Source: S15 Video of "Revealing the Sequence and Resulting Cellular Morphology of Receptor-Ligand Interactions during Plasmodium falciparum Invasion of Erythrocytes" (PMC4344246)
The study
The authors film live P. falciparum merozoites, released from rupturing schizonts, as they contact human erythrocytes in culture at 37°C. They block chosen interactions or change conditions and watch parasite and host cell.

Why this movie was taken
It is one of the calcium-imaging tests. Erythrocytes were loaded with Fluo-4 AM (brighter when calcium rises); the purified W2mef schizonts were not loaded. The medium is calcium-free DMEM with 2.5 mM EGTA, a calcium chelator. Left panel: brightfield. Right panel: green Fluo-4 fluorescence channel, apparently shown over brightfield (unsure). The two were captured in turn; the printed clocks differ by 1.66 s. The clock reads 0.00 s in the first frame and 118.00 s in the last (left panel). The first and last fields look different, so the file may join several clips with the clock restarting (unsure). No scale bar seen.

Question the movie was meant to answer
Without external calcium, does the Fluo-4 signal change when merozoites contact erythrocytes, and if so when and where? What do merozoites and erythrocytes do?

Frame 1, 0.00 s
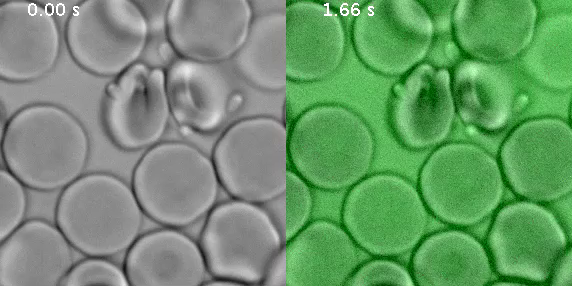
Merozoites, the roughly 1–2 µm invasive form of *P. falciparum*, must enter a new erythrocyte within minutes of leaving their schizont. In normal medium, they attach, and ligands of the EBA and Rh families engage the host surface while the parasite's actomyosin motor pulls on the membrane, so the erythrocyte buckles around them. The merozoite then turns its apex to the membrane; Rh5 binds basigin, which in other work is linked to a Fluo-4 spot at the contact; the AMA1–RON2 junction forms and the parasite drives itself in. The host often shrinks and grows spikes afterwards. With external calcium chelated by EGTA, this test asks whether that spot still appears, and so whether it depends on calcium from the medium.

Egress has already happened, since small free bodies, probably merozoites, lie around two central erythrocytes. Those two cells are strongly deformed, one deeply folded with knobs along its rim and the other dimpled, while most neighbours keep smooth, round outlines. Parasite-driven buckling is the likeliest cause, though an earlier shape change cannot be excluded. Fluo-4 shows no distinct spot at any contact: the brighter rims and bodies match brightfield highlights, so they are not evidence of calcium.

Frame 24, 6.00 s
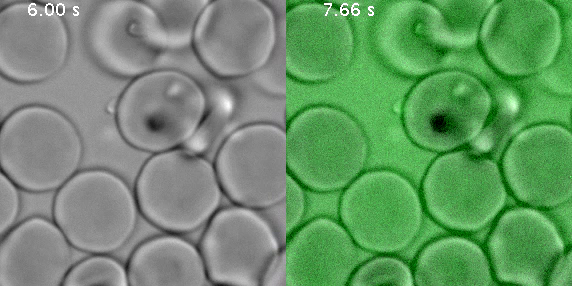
The deeply folded erythrocyte springs back within about 2 s and is nearly round by 4 s, with free bodies, probably merozoites, still at its rim and over its face. Such fast, reversible bending supports the earlier reading of parasite-driven buckling: the merozoite's motor probably pulls on the membrane through adhesive ligands, and the elastic spectrin skeleton restores the shape once the pull eases. A compact dark spot remains within its outline and sharpens. It may be a local dimple, or the schizont's pigment-rich residual body lying out of focus against the cell; this view cannot separate them.

The dimpled partner tips on edge, showing its thin disc profile, then slides partly against its neighbour. Erythrocytes farther away barely move, so the forces are local. Above, another erythrocyte folds more strongly, with a small body on its face by 6 s, probably another merozoite engaging it.

These vigorous deformations therefore continue in calcium-free medium. Fluo-4 shows no separate contact spot; its bright ends and dark spot match brightfield optics. No entry is visible.

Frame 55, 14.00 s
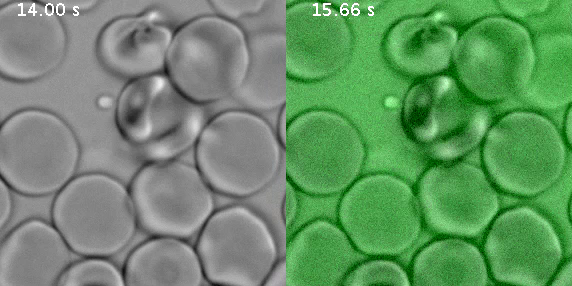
The central erythrocyte buckles again: still a smooth oval at 8 s, it carries a deep curved fold by 10 s, which sharpens into a crease by 12 s and persists at 14 s. Relaxation followed by refolding fits a merozoite that pulls in bouts, gripping through its ligands, easing, then pulling again. The small body at this cell's outer rim is clearly separated by 14 s while the fold persists, so that body is probably not the one pulling. A faint rounded feature within the fold could be the responsible parasite, or just curved membrane.

The partner, now tucked against the folded cell, is also bent, perhaps partly by contact. Above, the other engaged erythrocyte shows creases radiating from one point at 12 s, then a pucker beside a small body at its edge at 14 s, suggesting a focal pull by a merozoite.

Without external calcium, strong deformation recurs. Fluo-4 shows no distinct contact spot; its bright folds and free bodies match brightfield. No entry is visible.

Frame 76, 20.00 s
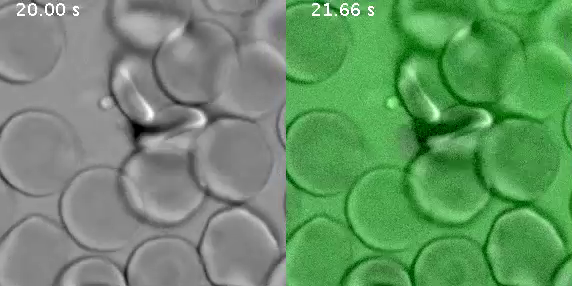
The central pair keeps bending and relaxing without external calcium, and the disturbance now spreads to its neighbours. The central erythrocyte's broad fold narrows to a sharp crease at 16 s, nearly smooths by 18 s, then returns as a strong ridge at 20 s. This fits repeated merozoite pulling against an elastic spectrin skeleton, although jostling between the crowded cells could contribute. The partner straightens into a thin edge-on disc by 18 s, with a small knob at one tip that may be a merozoite, then appears sharply folded where it meets the erythrocyte below, which shifts and overlaps it.

The upper erythrocyte loses its pucker by 16 s and tips smoothly, so its deformation was also reversible. The free body hardly moves as the central cell's rim returns to it; it is probably resting there, not driving the crease.

Fluo-4 shows no separate contact spot: bright ridges and the dark gap match brightfield. No entry is visible.

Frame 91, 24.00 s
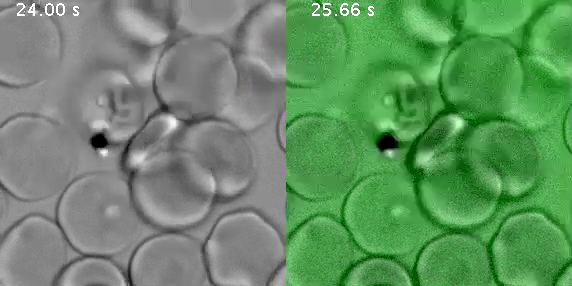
The central cluster comes apart, and the dark material among these cells emerges as a separate object: a compact black body lies in open medium at 24 s. It is probably the schizont's residual body, packed with haemozoin, the pigment left from haemoglobin digestion. The dark gap between the cells, and probably the earlier dark spot at the central erythrocyte, were likely this body out of focus.

The central erythrocyte narrows to an edge-on disc by 22 s, with at least two small bodies, probably merozoites, along its edge. By 24 s it is a faint, rounder outline, so it has probably turned and left focus; compression hides its interior. The partner stays edge-on but swings obliquely. Merozoite pulling may drive this tumbling, but released adhesions or flow could too.

Another probable merozoite appears over the lower-left erythrocyte, which stays round, so contact is unproven. Its bright Fluo-4-channel spot matches brightfield, giving no evidence of calcium. No entry is visible.

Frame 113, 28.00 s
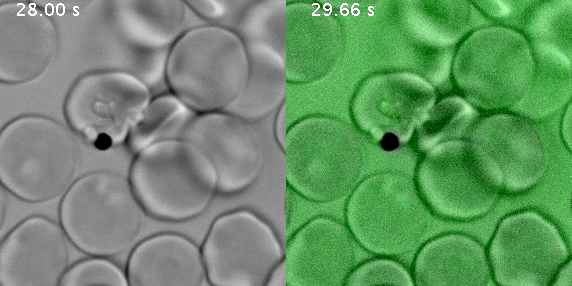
The central erythrocyte turns back into focus and deforms again, so its fading at 24 s was probably tumbling rather than damage. At 26 s it is a rounded cup with an elongated feature on its face. By 28 s its outline is angular, with small knobs along the edge between the haemozoin-rich residual body and the partner. Those knobs are probably merozoites still clustered where they were released, pulling on the membrane, although a puckered or early spiky host membrane could look similar. The small ring-like feature on its face could be a parasite or a dimple. The residual body now touches the rim, but has no motor and is probably just stuck there.

The partner goes from a slim edge-on profile to a shorter, bent one within 2 s. Blurred spots over the two left-hand erythrocytes weaken by 28 s while those cells stay round, suggesting loose drifting merozoites rather than engagement.

Fluo-4 still shows no separate contact spot; its bright folds and ring match brightfield. No entry is visible.

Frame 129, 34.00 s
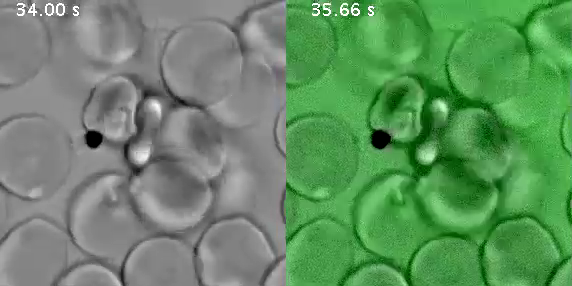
The central erythrocyte crumples much more strongly, then partly opens. It draws into a lobed, wrinkled body by 30 s, pinches at a waist by 32 s and is rounder at 34 s, though still creased and compact. Several merozoites pulling at once could do this, but tilting also reduces its visible outline, so I would not call it lasting shrinkage. The residual body stays at its rim throughout, as expected if passively stuck. The partner becomes a slim, edge-on dumbbell, and the erythrocyte beside it tips and folds.

Contact now seems to spread to the lower-left erythrocyte: a small body sharpens on it at 32 s, and a short crease appears there by 34 s, probably a merozoite pulling locally. That weakens my earlier reading of loose drift for this cell. On the left-hand erythrocyte, the spot shifts from centre to edge while the cell stays round, so drift still fits.

The brightest Fluo-4-channel areas, the dumbbell's ends, match brightfield highlights; no separate contact signal or entry is visible.

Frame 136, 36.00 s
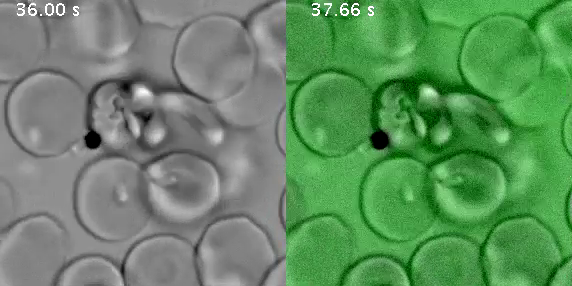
The central erythrocyte crumples again within 2 s, from the creased but opening form at 34 s into a tightly convoluted body with a dark rim and several small lobes. Merozoites held against it are probably pulling at several points at once. The lobes could be parasites, membrane folds or early spikes, and this single view cannot separate them. The residual body stays at its rim.

Engagement may also be spreading. The erythrocyte below the cluster acquires a sharp crease running inward from its edge beside a small bright body, as expected from a merozoite pulling at one point. By contrast, the lower-left erythrocyte loses its crease and becomes smooth and round while the small body remains over its face, so any pull there was brief and reversible. The left-hand erythrocyte moves against the cluster undeformed, and the one beside the partner tips into a slender profile; jostling or flow could explain both.

Fluo-4 still shows no separate contact spot, since its bright points match brightfield highlights, and no entry is visible.

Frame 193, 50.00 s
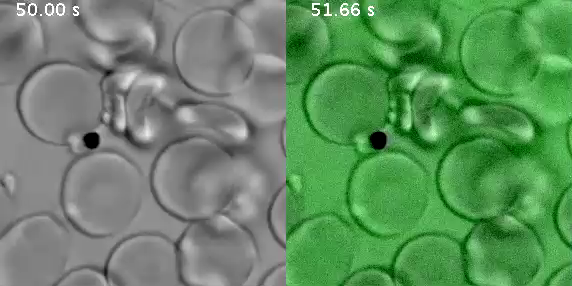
Parasites probably travel over the two erythrocytes below the cluster, while the central one stays crumpled. On the cell directly below, an elongated body, probably a merozoite, sits in a pit at 38–40 s, then crosses the face to the opposite rim by 46 s; the crease and pit vanish behind it. Half a cell diameter in 10 s is about 0.4 µm/s if the cell is 7.5 µm wide, near the 0.6 µm/s reported for gliding merozoites (PMC13212327), though a rolling host could also carry it. By 50 s the next erythrocyte, touching that rim, begins to buckle. On the lower-left cell, another body shifts off centre as the cell dents at 40 s, then reaches the rim by 46 s on a smooth host. Neither contact became entry. A blurred, lobed body lies out of focus beside the cell directly below.

The central cell narrows from an arched fold into a bent strip, beaded along one edge by 50 s. It does not round up as before, so repeated pulling or early spiking are both possible, though tilt contributes. The residual body stays beside small bodies, supporting passive sticking.

A faint Fluo-4 excess recurs within the central fold from 39.66 to 45.66 s and fades by about 47.66 s. It is the first candidate contact signal, but weak and confounded by folds. No entry is visible.

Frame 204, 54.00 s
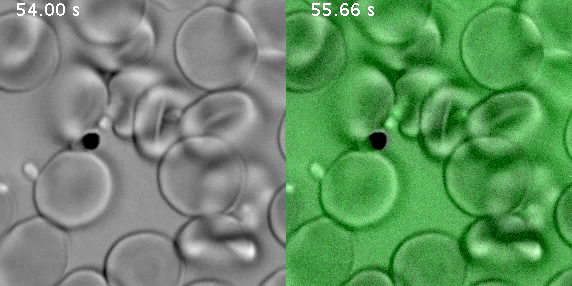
The crumpled central erythrocyte opens within about 4 s, so even its strongest deformation was reversible. The narrow, beaded strip of 50 s broadens by 52 s into a ruffled cell lying behind its former partner, and by 54 s only its lower end still looks pinched. The former partner, now the front cell, turns to show a face with a narrow crease, and the erythrocyte beyond it, the front cell's new partner, broadens from edge-on into a ridged oval. Elastic recoil of the spectrin skeleton explains this best, with tilt contributing and pulling possibly continuing. A cell that had shrunk and spiked lastingly would not be expected to smooth so fast, which argues against echinocytosis here.

Small bodies, probably merozoites, sit where the cluster meets the left-hand erythrocyte. That cell narrows by 54 s, and the lower-right one goes from bent to a dumbbell-like profile; fresh pulling or simple tipping could explain either. The lower-left erythrocyte drifts against the residual body but stays smooth, with an elongated body at its rim, outside the cell.

A Fluo-4-channel point at the left-hand contact rises above its surroundings more than equally bright free bodies do. It remains weak, and a gap of brighter medium between darker cells could look similar, so it is only a candidate for calcium. No entry is visible.

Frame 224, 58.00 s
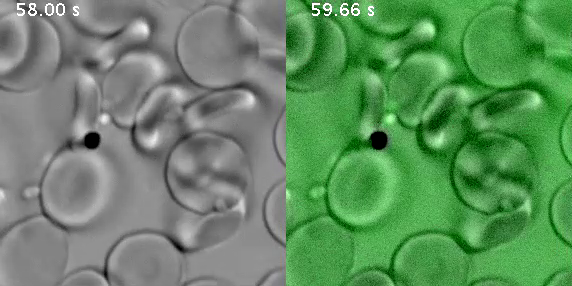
Merozoite engagement now appears strongest where the lower-right pair touch, without external calcium. By 56 s small bodies, probably merozoites, have come into focus at the lower edge of the erythrocyte below the cluster, against its dumbbell-shaped neighbour. By 58 s at least two ring-like bodies sit where the two cells overlap, and the neighbour's end is drawn to a point beside them, making a local pull on that membrane likelier than simple tipping. The host itself keeps a nearly circular outline. The dark and bright patches that now cross its face are therefore probably not deep folds, but the blurred, lobed body that lay beside it, drifting across its face out of focus.

In the cluster, the rear erythrocyte, so recently crumpled, rebounds to a smooth oval, while the creased front cell, the partner and the left-hand erythrocyte turn towards edge-on.

The Fluo-4-channel point persists at the left-hand contact, over and beside a bright body, so it remains only a candidate. The lower-right contact shows no comparable signal, although the neighbour is strongly drawn out. No entry is visible.

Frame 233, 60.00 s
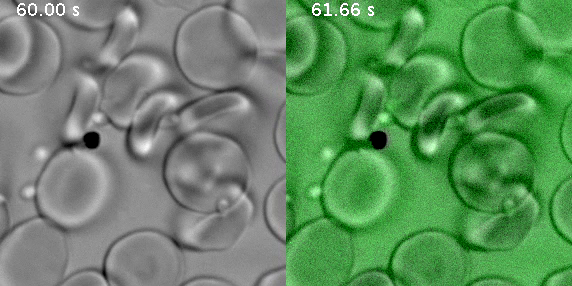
The grip on the lower-right neighbour loosens within 2 s. Its end, drawn to a point at 58 s, springs back to a broad, rounded margin, as an elastic membrane should once a pull eases. One ring-like body, probably a merozoite, stays where the two cells overlap, so it probably remains attached. Staying put is not entry, and the second body suggested there at 58 s is no longer distinct. The host's outline stays circular while the patches on its face shift slightly, again fitting an out-of-focus body across it rather than folds.

In the cluster, the front erythrocyte turns further edge-on, exposing a small body between it and the partner, perhaps another merozoite bridging two hosts. A further bright body comes into focus near the lower-left erythrocyte, which stays smooth.

The left-hand contact now shows two Fluo-4-channel points, one over the bright body and one at the rear erythrocyte's edge, where brightfield has no equally bright match. These strengthen the candidate for a local calcium signal, but they are weak, the host cells do not brighten, and cells could move between the brightfield and fluorescence exposures. No entry is visible.

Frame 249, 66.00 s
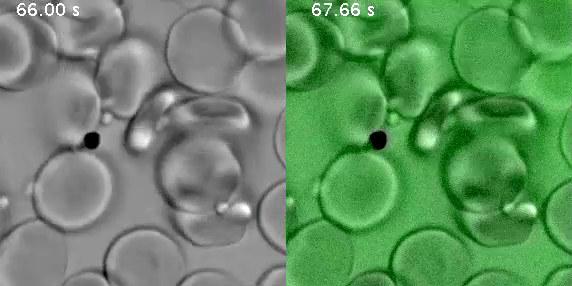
Without external calcium, the lower-right contact changes shape again, on the neighbour's side. The ring-like body stays where the two erythrocytes overlap, while the neighbour's nearby rim sharpens by 62 s and becomes a bright, rounded lobe by 66 s. This lobe may be membrane drawn up around the contact, or a second merozoite. The host keeps a circular outline, so the slow change in shading on its face does not show its own membrane being pulled or released.

At the left-hand contact, one small body, probably a merozoite, persists as the left-hand erythrocyte broadens from edge-on. The rear erythrocyte turns and shows a small knob beside that body by 66 s, suggesting tethering. The upper erythrocyte also opens abruptly into a broad, creased face, whereas the lower-left one stays smooth and round.

The left-hand Fluo-4-channel excess is about as strong at 67.66 s as at 61.66 s, so it has lasted longer than a brief flicker. It stays on the body and its contact, and neither host brightens. A real but small local signal, weak fluorescence of the parasite itself, or brighter medium in the gap all remain possible. No entry is visible.

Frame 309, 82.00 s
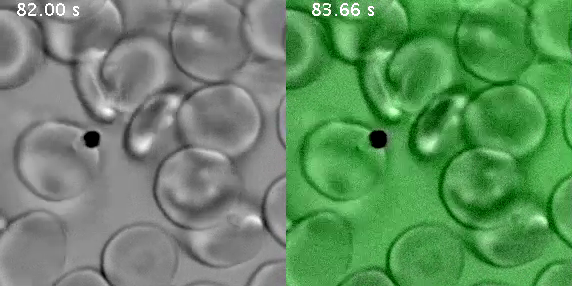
Without external calcium, one small body, probably a merozoite, seems to hold two erythrocytes together while both tumble. The left-hand cell turns edge-on by 70 s and the rear cell by 74 s, and the body stays between their tips until they converge at 78 s. By 82 s the rear cell is face-on again, with the left-hand cell curved against it and a bright body at its tip. Passive adhesion and flow could do much of this, so active pulling is not proven.

At the lower-right pair, the ring-like body moves with the neighbour, suggesting it mainly grips that cell, and the bright lobe shrinks by 74 s. The host stays circular; the dark curve that becomes a ring on its face by 82 s is probably the blurred, lobed body crossing it. The front cell stays slim until about 80 s and only begins to broaden, whereas its partner opens into a disc. The lower-left cell moves and tilts beneath the stationary residual body, perhaps anchored to the coverslip.

The weak Fluo-4-channel excess at the left-hand contact lasts to about 75.66 s and is lost as the tips converge and the cells turn. Neither tethered host brightens as a whole. No entry is visible.

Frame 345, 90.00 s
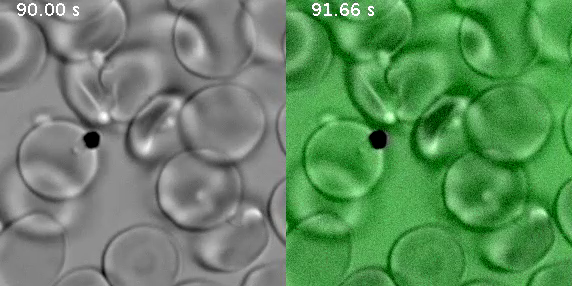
Without external calcium, the engaged erythrocytes mostly relax, while small bodies, probably merozoites, stay attached. The lower-right host keeps its circular outline and loses the ring-like shading by 84 s, leaving a bright point near its centre through 90 s. That could be a merozoite on its face, or one lobe of the blurred body passing across it; the cell neither shrinks nor grows spikes, so it is not evidence of entry. Its neighbour swings round and keeps a bright lobe at its tip.

The left-hand cell slowly broadens from edge-on, with a straight crease running to the body at its tip. A second body sharpens by 86 s where it meets the rear and uppermost cells, so tethering probably occurs at both ends. The lower-left cell tilts back to a round disc by 84 s with a small body on its rim, while the residual body stays put. The upper cell develops a sharp oval pit by 90 s, perhaps pulling or merely tilt.

Fluo-4-channel points still match brightfield bodies or highlights.

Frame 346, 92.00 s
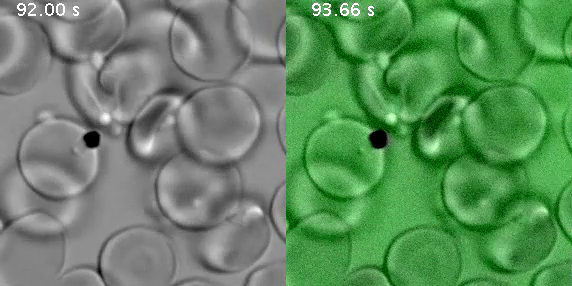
The left-hand and rear erythrocytes stay tethered through small bodies, probably merozoites, while their membranes keep bending without external calcium. Within 2 s the left-hand cell's straight crease softens into a shallow curve, but the bright body at its tip barely moves, so adhesion appears to outlast the local deformation. The rear cell gains a narrow cleft running to its lower margin beside that contact. Pulling could produce it, though so could overlap between the two turning cells. Another small body becomes visible just below this margin, perhaps a merozoite moving into focus.

The upper erythrocyte's sharp pit broadens and fades, making tilt or a brief bend likelier than a fixed attachment. The lower-right host keeps its fainter central point as its neighbour slides against it, and neither shows entry.

The brightest Fluo-4-channel body matches brightfield. A faint, greener haze just inside the left-hand cell's tip lies within the folding, moving contact, so it is not secure evidence of calcium.

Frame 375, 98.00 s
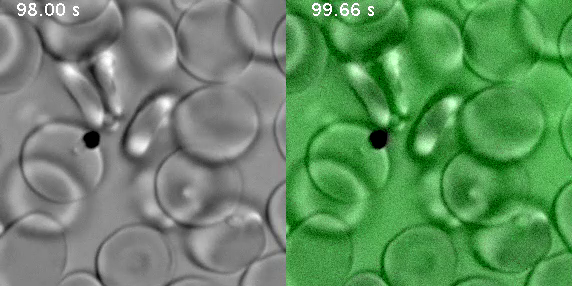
Two small bodies, probably merozoites, stay at the lower junction of the left-hand and rear erythrocytes as both hosts turn edge-on, again suggesting that adhesion holds without external calcium. The rear cell's cleft is nearly gone by 94 s, so it was a transient fold or overlap. Between 94 and 96 s both cells swing into slim profiles whose lower tips meet while their upper ends splay apart. The body at the upper end is no longer distinct, so that tether has released or is hidden, weakening my case for tethering at both ends. Rotation about a sticky contact could explain this without active pulling.

At the lower-right pair, pale lobes emerge by 94–98 s beyond the host's rim nearest the lower-left cell, and the bright point on its face shifts towards that side. Both are probably parts of the blurred, lobed body passing across the host, so the point is weak evidence for a merozoite pulling there. A ring-like body reappears where the neighbour overlaps the host.

The edge-on cells' bright Fluo-4-channel ends match brightfield highlights, and the junction bodies show no secure separate signal. No entry is visible.

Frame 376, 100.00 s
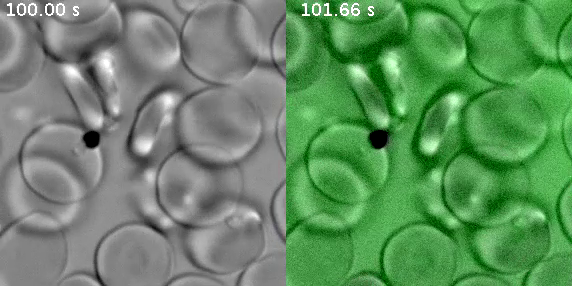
The system is in a quiet interval: adhesion without external calcium holds, but no new bout of strong deformation begins. The left-hand and rear erythrocytes stay edge-on with their lower tips together, and the small bodies between them, probably merozoites, remain in place, though less distinct. That both hosts keep their positions fits a sticky contact that needs no continuous pulling.

At the lower-right pair, the host's bright point blurs and moves slightly closer to the rim where the pale lobes lie, and those lobes become more distinct. This fits one lobed body sliding out from across the host, with no pull on the host's own membrane. The ring-like body stays where the neighbour overlaps.

The separate edge-on erythrocyte shifts alongside its rounded neighbour, whose face gains a shallow diagonal shadow, probably from tilting. Its bright Fluo-4-channel ends match the thick rims of an edge-on disc in brightfield, so they do not report calcium. The junction bodies show no secure separate signal, and no entry is visible.

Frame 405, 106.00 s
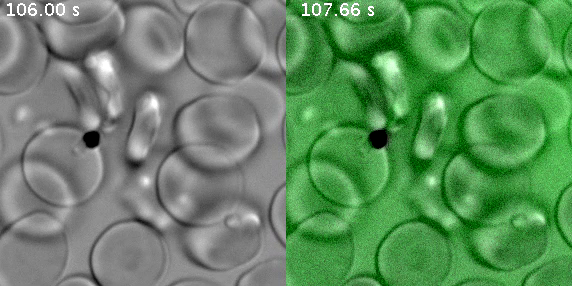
The quiet interval ends at the tethered pair, where the rear erythrocyte starts to bend again while its lower tip stays joined to the left-hand cell. Both stay slim until 104 s. By 106 s the rear cell has broadened, with fine creases crossing its face, while the left-hand cell has dimmed and its upper end has blurred, probably by tilting out of focus. The small bodies at the junction, probably merozoites, barely move, so adhesion again holds without external calcium. Renewed pulling could wrinkle the rear membrane, but turning could simply expose older folds.

The separate edge-on erythrocyte swings more upright and gains a slight waist. Just beyond its lower end, a bright point sharpens by 102 s, joined by pale material to other lobes beside the lower-right host. It is probably a knob on the lobed body that is sliding clear of that host, not a free merozoite. The host's bright point drifts further towards the same side, and the ring-like body keeps its place on the neighbour without entering.

Fluo-4 shows no separate contact signal: the rear cell's brighter face and the bright knob match brightfield.

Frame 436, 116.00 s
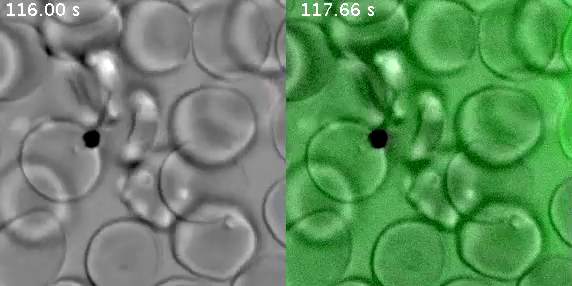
A crumpled erythrocyte probably comes into focus as the lobed body slides clear of the lower-right host. At 106 s there is a bright point with a faint trail. By 108 s they resolve into one knobbed, lobed body that persists, and by 116 s it is angular, with a beaded margin and a small ring-like feature near its upper end. Its blurred lobes suggest it was already knobbed before it came into focus, so nothing here dates or explains the change. Several attached merozoites pulling, host shrinkage with spiking, or an erythrocyte spiky from the start could all give this shape, and none is evidence of entry.

At the lower-right pair, the neighbour loses its bright lobe and opens into a disc by about 112 s, while the ring-like body stays on its face, so adhesion outlasts the deformation. The point on the host, now near the rim facing the knobbed cell, sharpens again, perhaps one of that cell's knobs seen through the overlap. The upright edge-on erythrocyte bends modestly, and the tethered pair stays joined.

Fluo-4-channel bright points on the knobbed cell, and the host's point, match brightfield; no separate contact signal appears.

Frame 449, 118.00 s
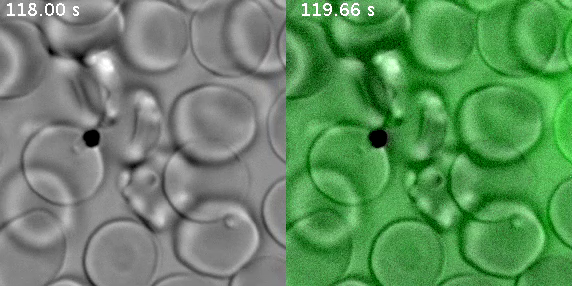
The knobbed erythrocyte stays crumpled over this 2 s step. Its ring-like feature sharpens into a dark-centred ring, and its margin beads stand out more. That feature could be an attached merozoite or a pit in the membrane. The shape looks more sustained than the rebounding bouts elsewhere, so a stable spiky cell is likelier than repeated pulling, though focus also contributes. The adjacent edge-on erythrocyte broadens, probably by tilting. The tethered pair stays joined, and the ring-like body holds its place on the lower-right neighbour. The host's bright point, close to the rim facing the knobbed cell, softens, as expected if it belongs to the overlapping cell and not to a merozoite on the host.

Fluo-4 shows no separate signal at these contacts, and the engaged erythrocytes read at or near the level of the medium. An erythrocyte drifting in at the far-right edge, however, is about half as bright again as the medium, without a brightfield counterpart. Heavier dye loading or raised resting calcium could explain it, and no merozoite contact is visible there. It shows that a strongly fluorescent cell would be seen. To the end, adhesion and reversible deformation occur without external calcium, with no visible entry and no secure contact-linked calcium signal.

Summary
Merozoites grip erythrocytes through surface ligands and probably pull with an actomyosin motor, while the spectrin skeleton springs the membrane back. Egress had already happened at 0 s, and two erythrocytes beside small bodies, probably merozoites, were folded. The central one relaxed by about 4–8 s, then refolded from 10 s. The cluster opened at 22–24 s, exposing a compact dark object, probably the haemozoin-rich residual body. The central erythrocyte crumpled hardest at 28–50 s, then opened within about 4 s and was a smooth oval by 56–58 s, so even this was reversible. At 36–46 s a probable merozoite crossed the face of the cell below, after which the next cell buckled and was drawn to a point at 58 s. From about 54 s, one or two small bodies stayed between the left-hand and rear erythrocytes while both tumbled, so adhesion outlasted deformation. A knobbed erythrocyte, probably out of focus since about 40 s and drifting across the lower-right host, came into focus by 108 s. That host stayed circular, so the patches on its face were probably not folds. Contact and deformation therefore continued for two minutes without external calcium, with no visible entry.

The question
The movie answers this partly. No engaged erythrocyte brightened as a whole: hosts stayed at or near the level of the medium. One weak focal Fluo-4 excess recurred in the central fold and then at the left-hand contact, at 39.66–45.66 s and about 53.66–75.66 s. It exceeds what brightfield alone explains, but parasite fluorescence, brighter medium in a narrow gap, or movement between exposures could produce it. In the paper's calcium-containing movies (S13, S14), contact spots stand out several-fold more strongly on the display; in S14 the whole host then brightens and spikes. Nothing like that happens here, although display scaling differs and these hosts are dim.

This does not show that the spot needs calcium from the medium. Imaging elsewhere places it outside the erythrocyte membrane, at the parasite's apex, and suggests dye enters a calcium-rich rhoptry neck through a pore (PMC8206130). Merozoites lacking Rh5 deform erythrocytes without invading (PMC9712106). These merozoites may simply not have reached the Rh5–basigin step.

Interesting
First, small bodies seem to tether two erythrocytes through repeated tumbling (58–118 s), at the contact with the weak Fluo-4 excess. Adhesion may persist without continuous pulling, or a stalled merozoite may leak a small signal. I am moderately sure of tethering but unsure these are merozoites. A merozoite label, simultaneous two-channel imaging and ligand-blocking antibodies would test it.

Second, the knobbed erythrocyte keeps its shape, unlike the rebounding cells. Host spiking without external calcium is possible, but it was probably lobed from about 40 s, and the paper's other calcium-free movie (S12) has a spiky erythrocyte 10 s before its clock zero. A pre-existing spiky cell is therefore likelier. Volumetric imaging from before egress would settle it.

Third, one erythrocyte drifting in at the far-right edge is about half as bright again as the medium at 119.66 s, without a brightfield counterpart or visible parasite. Heavier dye loading is likeliest; raised resting calcium, for instance in an aged cell, is possible. I am confident of the brightness, not its cause. A ratiometric dye plus ionophore calibration would distinguish them.

